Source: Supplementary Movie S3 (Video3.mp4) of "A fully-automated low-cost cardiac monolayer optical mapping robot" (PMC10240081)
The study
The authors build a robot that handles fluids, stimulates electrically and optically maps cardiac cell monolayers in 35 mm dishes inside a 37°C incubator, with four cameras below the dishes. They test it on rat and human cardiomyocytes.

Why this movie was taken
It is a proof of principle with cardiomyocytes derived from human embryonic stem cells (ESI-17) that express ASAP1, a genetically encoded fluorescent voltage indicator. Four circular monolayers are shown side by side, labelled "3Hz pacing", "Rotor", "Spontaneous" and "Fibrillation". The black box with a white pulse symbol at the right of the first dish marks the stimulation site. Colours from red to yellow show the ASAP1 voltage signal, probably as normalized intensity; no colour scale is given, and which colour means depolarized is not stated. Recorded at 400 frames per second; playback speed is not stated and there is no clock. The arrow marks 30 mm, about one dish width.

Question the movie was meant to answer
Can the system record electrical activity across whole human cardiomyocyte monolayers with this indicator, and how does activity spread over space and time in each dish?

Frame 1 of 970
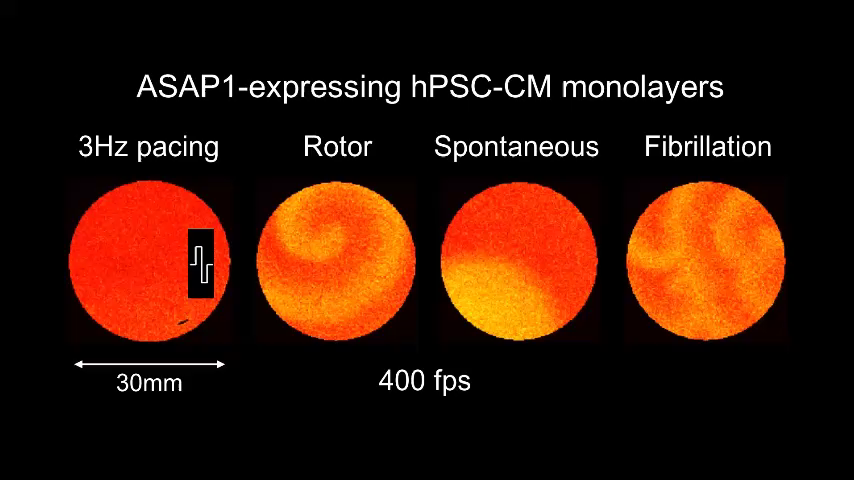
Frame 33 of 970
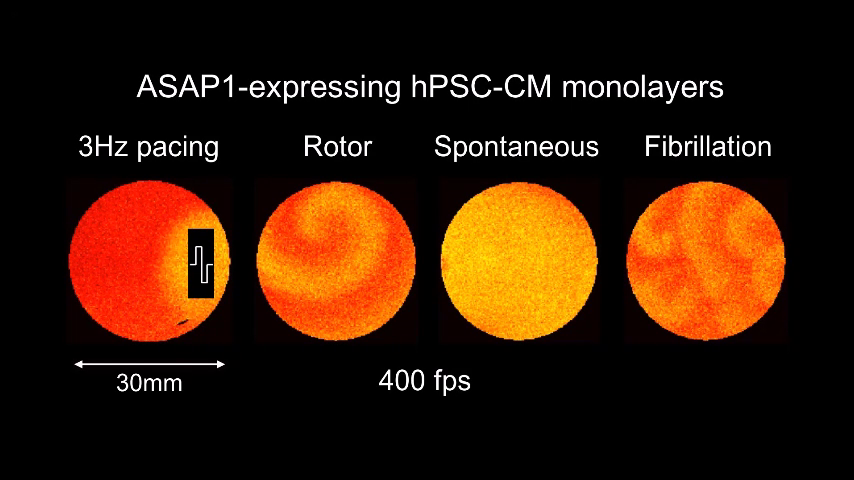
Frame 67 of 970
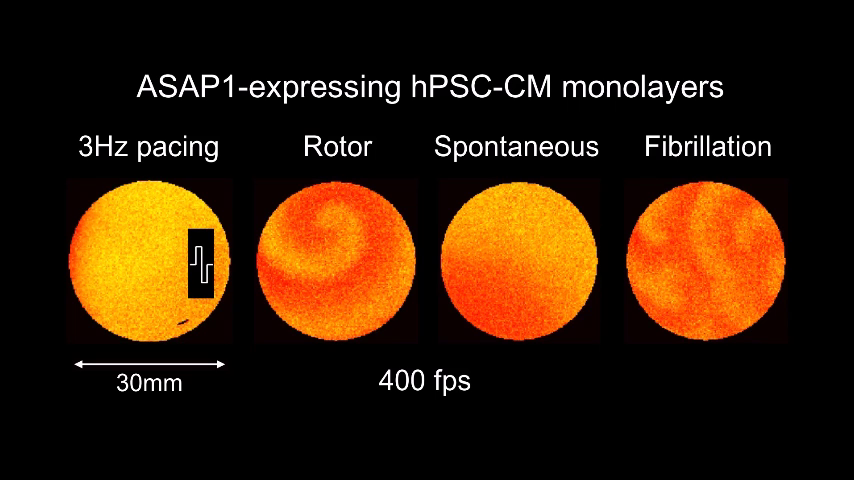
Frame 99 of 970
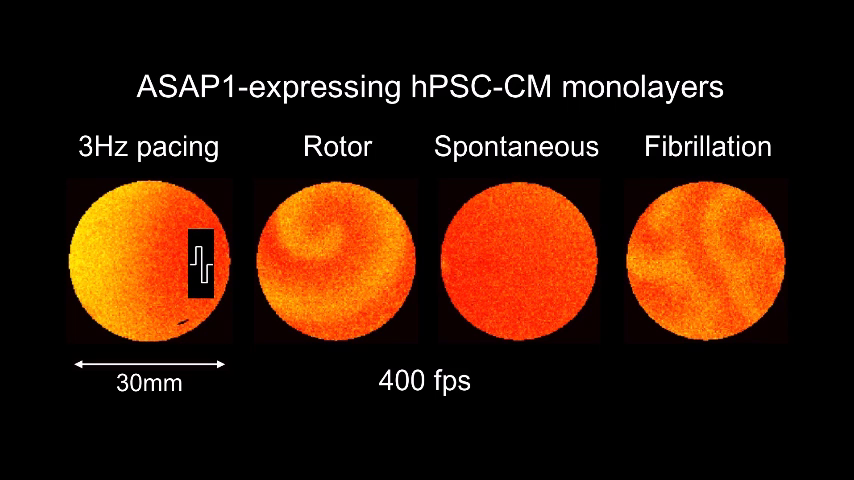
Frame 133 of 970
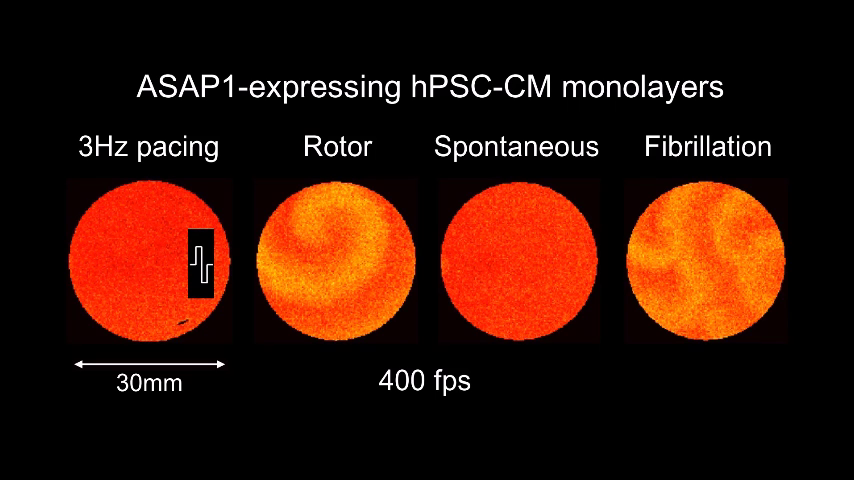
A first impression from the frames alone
Some rotors drift by millimetres while neighbouring rotors in the same sheet stay almost fixed. The notes record the same five pivots throughout, but one moves nearly 8 mm in total and another about 5 mm, while the rest shift by a millimetre or so. A rotor pinned to a hole or scar should not travel like this, so the moving ones are probably functional rotors held by refractoriness. The drift is slow and directed over roughly 20 turns, and one rotor moves away from the rim. Possible drivers, all inferred, are a gradient in action potential duration or coupling, repulsion or entrainment by waves from neighbouring rotors, or local anchoring of the stationary ones. One dish may therefore hold both anchored and free rotors.

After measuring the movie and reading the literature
Electrical whirlpools wander through one heart-cell sheet
In one fibrillating sheet of human heart cells, all five long-lived rotating waves drifted by 2 to 7 mm within 2.4 seconds, including one that had stayed put for about 15 turns, and the tissue each one left behind became active again, so none is shown to be fixed to a hole or scar.

Rotors are waves of excitation circling a pivot. They may be held by a hole or scar, or turn freely around excitable cells. The first reader saw two of five pivots in the fibrillation dish travel millimetres while the rest stayed put, and suggested that one sheet may hold free and anchored rotors. Why they drift cannot be tested here: the movie has no map of action potential duration, coupling or cell type, and there is only one such dish.

The movement is real. Phase mapping finds five pivots in 485 of 485 decoded frames, about 22 turns at 9.1 Hz. The one nearest the right rim travels 6.9 mm net, inward; the left one travels 4.3 mm. Image texture does not shift and an artificial drift is recovered. The lone rotor in the neighbouring dish ends 0.1 mm from its start. Smoothing of 2.5-6 px gives the same result; at 1.5 px one of the slower pivots loses its track briefly.

The contrast is overstated. The three 'fixed' pivots move 2.0, 2.8 and 2.9 mm. The left pivot rests within about 0.8 mm for some 15 turns and then slides 4 mm in 0.8 s. Stillness over part of a clip is therefore not evidence of anchoring.

The reader was right that the movers are functional, and this extends to the others. At 5 of 5 starting sites the signal is weak while the pivot is there and recovers once it leaves; at 5 of 5 final sites it fades on arrival. Recovery is full for the two travellers, less complete for two slower pivots, and part of the tissue under those three was never vacated long enough to test.

The driver is undecided. The rim pivot moves toward its neighbour, and directions bear no steady relation to nearest rotor or centre. Rotation is slower during faster drift in four of five rotors, but the fifth shows nothing, the control rotor's rate also wanders, and cause cannot be told from effect.

Rat dishes in Video5 show nearly still and moving pivots in separate dishes, so the pattern is not repeated.

The source paper never analyses this dish. Drifting and anchored spirals are known in human stem-cell tissue and rat monolayers. What remains is a clean but ordinary example: several long-lived rotors drifting unequally in one human sheet.

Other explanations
1. One dish holds both anchored and free rotors (first reader's closing idea). For: B, C and D move less; A sat still for about 15 turns. Against: 5 of 5 move at least 2 mm, 5 of 5 starting sites recover signal, A later leaves, and the displacements form a spread (2.0, 2.8, 2.9, 4.3, 6.9 mm). About 10% that at least one is anchored for most of the clip.

2. Push by faster waves from neighbours, as main cause of drift. For: E is the slowest rotor (8.8 against 9.0-9.1 Hz). Against: E moves toward A and their collision line (A-E distance 17.1 to 11.1 mm). Drift has no consistent relation to the nearest rotor (mean cosine 0.14), the centre (0.21) or the other rotors' centroid (0.30). Low power with five rotors. About 15%.

3. Drift down a gradient in action potential duration, as main cause. For: drift toward longer-period regions is stated; A slows from about 9.25 to 8.8 Hz as it moves. Against: E's rate does not fall steadily along its path and B's rises. Duration was not measured. About 30%.

4. Repulsion from the rim. For: E moves inward. Against: A, 5.5 mm from the rim, stays still for 1.6 s and B ends nearer the rim (7.0 to 5.3 mm). About 10%.

5. Artefact (stage motion, splice, replaced rotor, ordinary meander). Against: zero texture shift, tracks in 485/485 frames at three of four smoothing levels, injected-drift recovery, Rotor dish control. For: C's track break at 1.5 px smoothing. Under 5%, and not for A or E.

Remaining weight on cause: unknown or mixed.

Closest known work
Nearest opened: PMC5715012. Human iPSC-derived cardiac tissue sheets under a potassium-channel blocker show anchoring and meandering (drifting) spiral centres, with traces. Same: human stem-cell-derived tissue, both behaviours. Differs, in the passages read: separate recordings of one spiral, drug-induced, contraction imaging, mixed multilayer tissue.

PMC4917258 (opened): rat atrial monolayers; spiral tips 'generally non-stationary', drifting, and one anchored at a clump of heterogeneity. Differs: rat, tip paths not resolved, anchored case separate.

PMC6195347 (opened): rat atrial monolayers; cores dragged with light; says spirals drift toward longer-period regions and that drifting spirals can anchor (citing Davidenko 1991). Differs: imposed movement.

PMC6004038 (opened): HL1-6 monolayers with fixed cores; calls meander and drift important in fibrillation, citing Jalife and Gray 1996, 'Drifting vortices of electrical waves underlie ventricular fibrillation in the rabbit heart' (not opened).

PMC9486478 (opened): singularity lifetimes in fibrillation, not drift.

PMC7840178 and PMC4637448 (abstracts only): drift from illumination or anatomy, in simulation.

What is left as new: only the simultaneous tracking of five long-lived rotors with unequal, intermittent drift in one human sheet (1 dish).

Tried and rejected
Rigid image motion: texture shift 0.0 px. Repeated frames: none. Tracking failure: injected drift recovered; smoothing of 2.5-6 px agrees, but 1.5 px breaks C's track. Repulsion from nearest rotor, centre or rim as a rule: mean cosines 0.1-0.3, low power. Holes under the pivots: signal returns at 5 of 5 starting sites, with some pixels untestable for B, C and D. Frequency-speed link: survives a circular-shift test but absent in B and confounded with cause. First Video5 script found no dish because of a size filter, redone in a check with the electrode patch masked; short tracks near edges there are less reliable. Action potential duration and staining tests cannot be run on this movie. Ten searches found no report of simultaneous rotor tracking in human stem-cell sheets; they cover only open titles and abstracts.

